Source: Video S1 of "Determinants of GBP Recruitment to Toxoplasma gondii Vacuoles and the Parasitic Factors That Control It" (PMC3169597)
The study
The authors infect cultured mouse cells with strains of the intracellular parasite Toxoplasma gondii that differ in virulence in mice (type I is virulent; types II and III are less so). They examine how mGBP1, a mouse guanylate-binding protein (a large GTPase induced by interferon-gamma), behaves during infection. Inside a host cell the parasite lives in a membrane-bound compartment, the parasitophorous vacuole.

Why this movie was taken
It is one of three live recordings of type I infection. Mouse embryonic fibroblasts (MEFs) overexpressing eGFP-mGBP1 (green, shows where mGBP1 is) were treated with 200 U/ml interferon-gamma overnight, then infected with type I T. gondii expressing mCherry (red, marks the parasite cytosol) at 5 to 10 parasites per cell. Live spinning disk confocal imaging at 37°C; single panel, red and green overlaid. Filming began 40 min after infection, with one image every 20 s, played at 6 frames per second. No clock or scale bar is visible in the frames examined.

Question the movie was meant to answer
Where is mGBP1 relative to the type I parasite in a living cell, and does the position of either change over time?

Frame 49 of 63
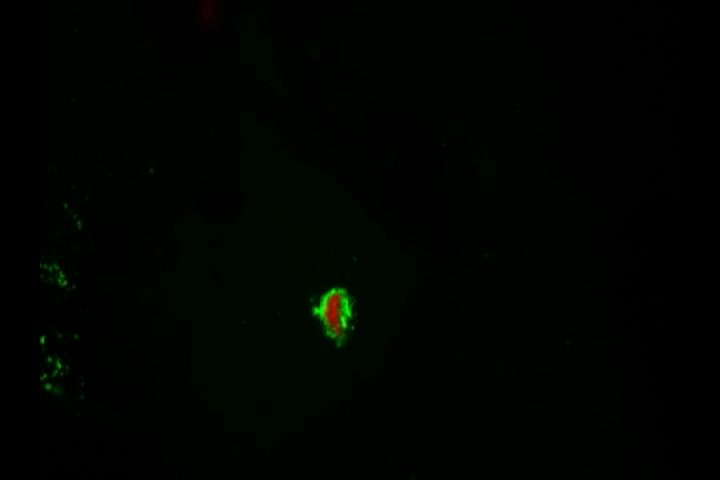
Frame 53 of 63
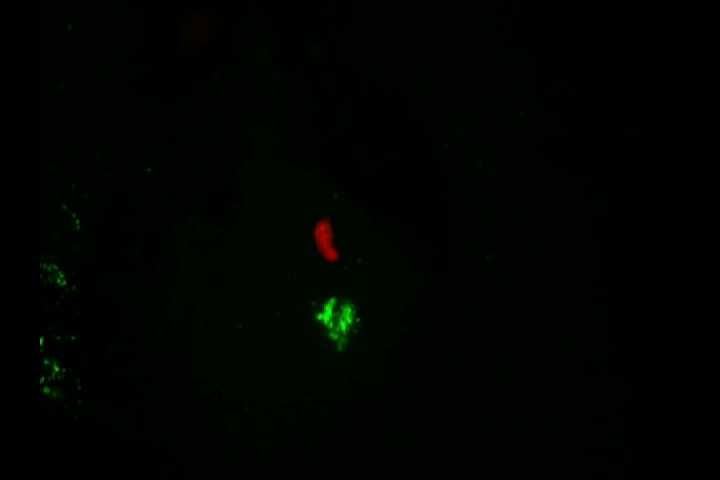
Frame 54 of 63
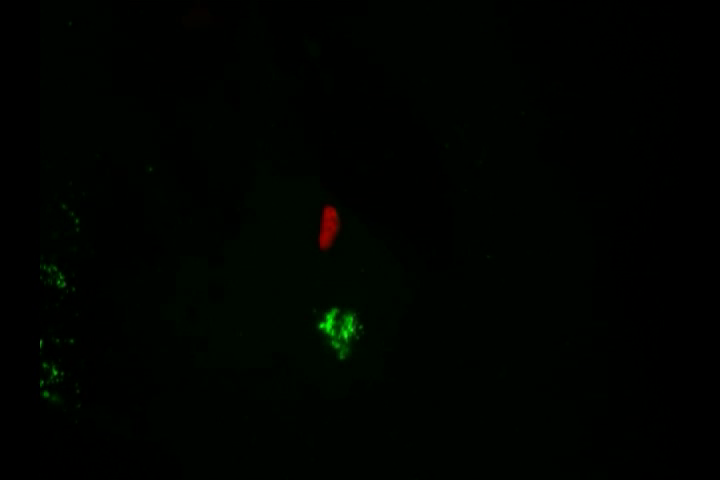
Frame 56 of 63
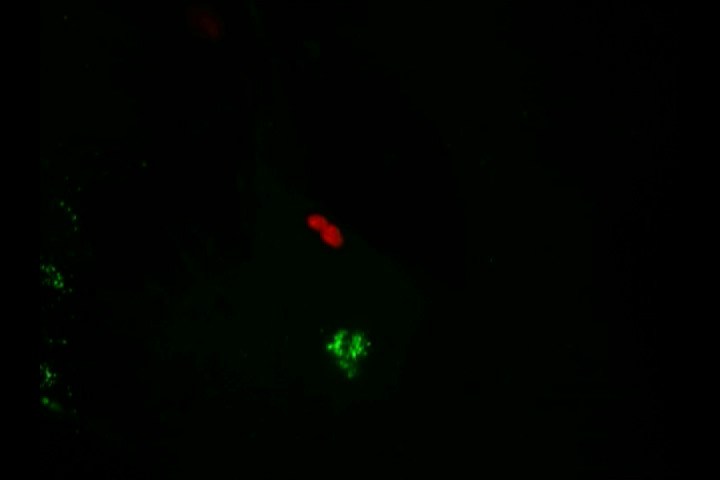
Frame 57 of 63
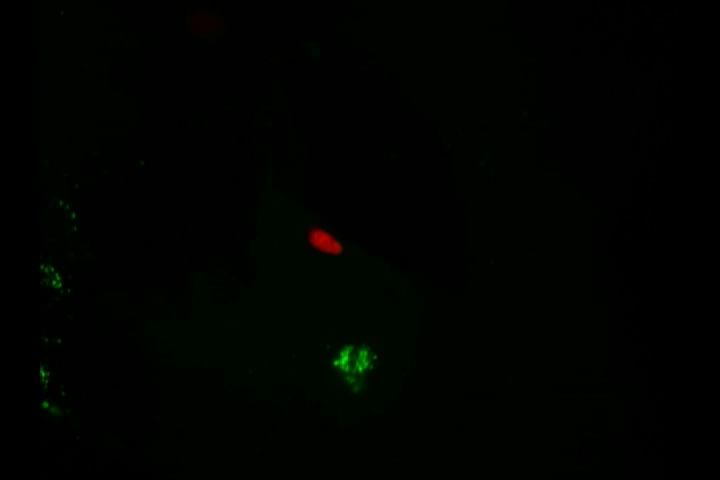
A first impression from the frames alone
A type I parasite leaves a nearly closed mGBP1 coat within one 20 s interval, and the coat stays behind. Seen: in frame 49 the mCherry body lies inside an almost closed eGFP-mGBP1 shell. In frame 50 it is mostly outside, beyond the first-coated end, and the shell is open there. The parasite carries no visible mGBP1 and keeps its mCherry. Known: IRG/GBP attack on less virulent strains usually ends with vacuole rupture and parasite permeabilisation, and parasite motility is actin-myosin driven. Inference: the parasite actively escaped from a coated, perhaps weakened, compartment. The coat may mark a vacuole that type I parasites can abandon alive, or coating may trigger the escape. The cause is not shown.

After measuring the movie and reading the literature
Virulent Toxoplasma slips out of its GBP1-coated vacuole
A virulent Toxoplasma parasite jumps out of the host-defence protein shell around its vacuole between two frames 20 seconds apart, keeps its red marker and leaves the shell behind; the source paper already reports such escapes.

The tests that would give the cause (a motility blocker, a vacuole-membrane marker, matched uncoated vacuoles) cannot be made from these movies. What follows is about what is seen.

In interferon-treated mouse cells, coating of a Toxoplasma vacuole by guanylate-binding proteins usually precedes vacuole rupture and parasite death. Here a virulent type I parasite leaves instead. Between frames 49 and 50 it jumps 37.7 px, about 0.8 of its length; none of the 48 earlier steps exceeded 1.2 px. The coat moves about 2 px and its signal does not fall (133k, 141k, 147k). Green over the parasite drops from 44 to about 6. The shell is open where the parasite emerges and stays behind. Its mCherry rises by a third on exit, so it had not simply leaked.

Five coated parasites could be followed across three movies. Three exited quickly: this one and two in Video S2. In Video S3 one coat peeled slowly from an almost stationary parasite and one ring persisted. A lasting intact shell was seen in only one of three fast exits: one S2 shell faded within about four frames and the other shrank to a cap on the parasite's rear.

Active egress is the best explanation, about 75%. In S2 the right-hand parasite moves 92 px away and 65 px back in successive frames beside its stationary shell, which passive expulsion does not predict. Motility is still inferred, and membrane damage by the coat proteins may help. That coating triggers exit is not shown: delays run from about 2 min to at least 28 min, and one ringed parasite did not exit in nearly 2 h. Host failure as the trigger is not excluded, though host green near the coat is steady through frames 49-53. An apparent drop in host area at frames 54-55 coincides with a focus change and is not used.

The event is already published. The source paper says type I parasites escaped from mGBP1-positive vacuoles, cites these three videos, never saw it for types II or III, and gives two outcomes. Figures 1, 2, S1 and S2 do not show it. In macrophages, GBP2-targeted parasites egress or shed GBP2 when iNOS is inhibited. What remains is measurement only. The first reader saw the event correctly; the active-escape reading is reasonable and the triggering idea is untested.

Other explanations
The first two can accompany active egress, so their figures are chances of contributing, not exclusive shares.
1) GBP/IRG damage opens the vacuole first and the parasite then moves out: about 35%. For: known GBP/IRG action. Against: no visible gap in f49; mCherry kept. Not testable without a rupture probe.
2) Host-cell failure or ion change triggers egress: about 20%. For: the host later retracts; egress after host breakdown is cited in PMC2629126's references. Against: host green near the coat is steady through f49-53 and retraction is clear only afterwards. An earlier ion change would be invisible.
3) Passive expulsion by contraction or pressure, instead of motility: about 10%. Against: coat still during the jump, continued turning, and the reversal in S2 right.
4) Coat lies on another structure, or an uncoated vacuole membrane travels with the parasite: about 10%. Untestable here.
5) Drift, splice, focus or channel lag: under 3%. The coat and background are continuous over f49-50 and the separation lasts to f57. Lag could only alter exact overlap in f50.

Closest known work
Nearest: PMC3169597 (source, opened): same movie, same event, same reading. What is left as new is only measurement (timing, signals, coat-to-exit delays).
PMC10973475 (opened, passages): live GBP2-targeted parasites in mouse macrophages; with iNOS inhibited, egress of GBP-targeted parasites rises and some shed GBP; authors suggest parasites may sense PVM damage. Same kind of event; other GBP, cell type and condition, imaged every 20 min.
PMC2629126 (opened, passages): IRG-driven vacuole disruption and necrosis; a parasite in an uncoated intact vacuole apparently leaves the dying host by active movement. Differs: the escaper was uncoated.
PMC6974569 (opened, passages): type II parasites, GBP enters the vacuole and parasite integrity is lost; the opposite fate.
Abstract only: PMC4786432, PMC8789288, PMC8789315, PMC6372287.

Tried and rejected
Drift or splice: rejected. mCherry leak as sole cause of dimming: rejected for S1 and S2 right (red 72.5k to 96.6k; 21.0k to 28.2k), undecided for S2 left. Intact coat as the general outcome: rejected, 1 of 3 fast exits. Host collapse timed to f54 from outline area: withdrawn, focus changed there. Constriction ring at exit: not claimed, shallow minimum. Coat as a fixed timer or sufficient trigger: rejected on delays and one persistent ring. S3 as another fast exit: rejected.

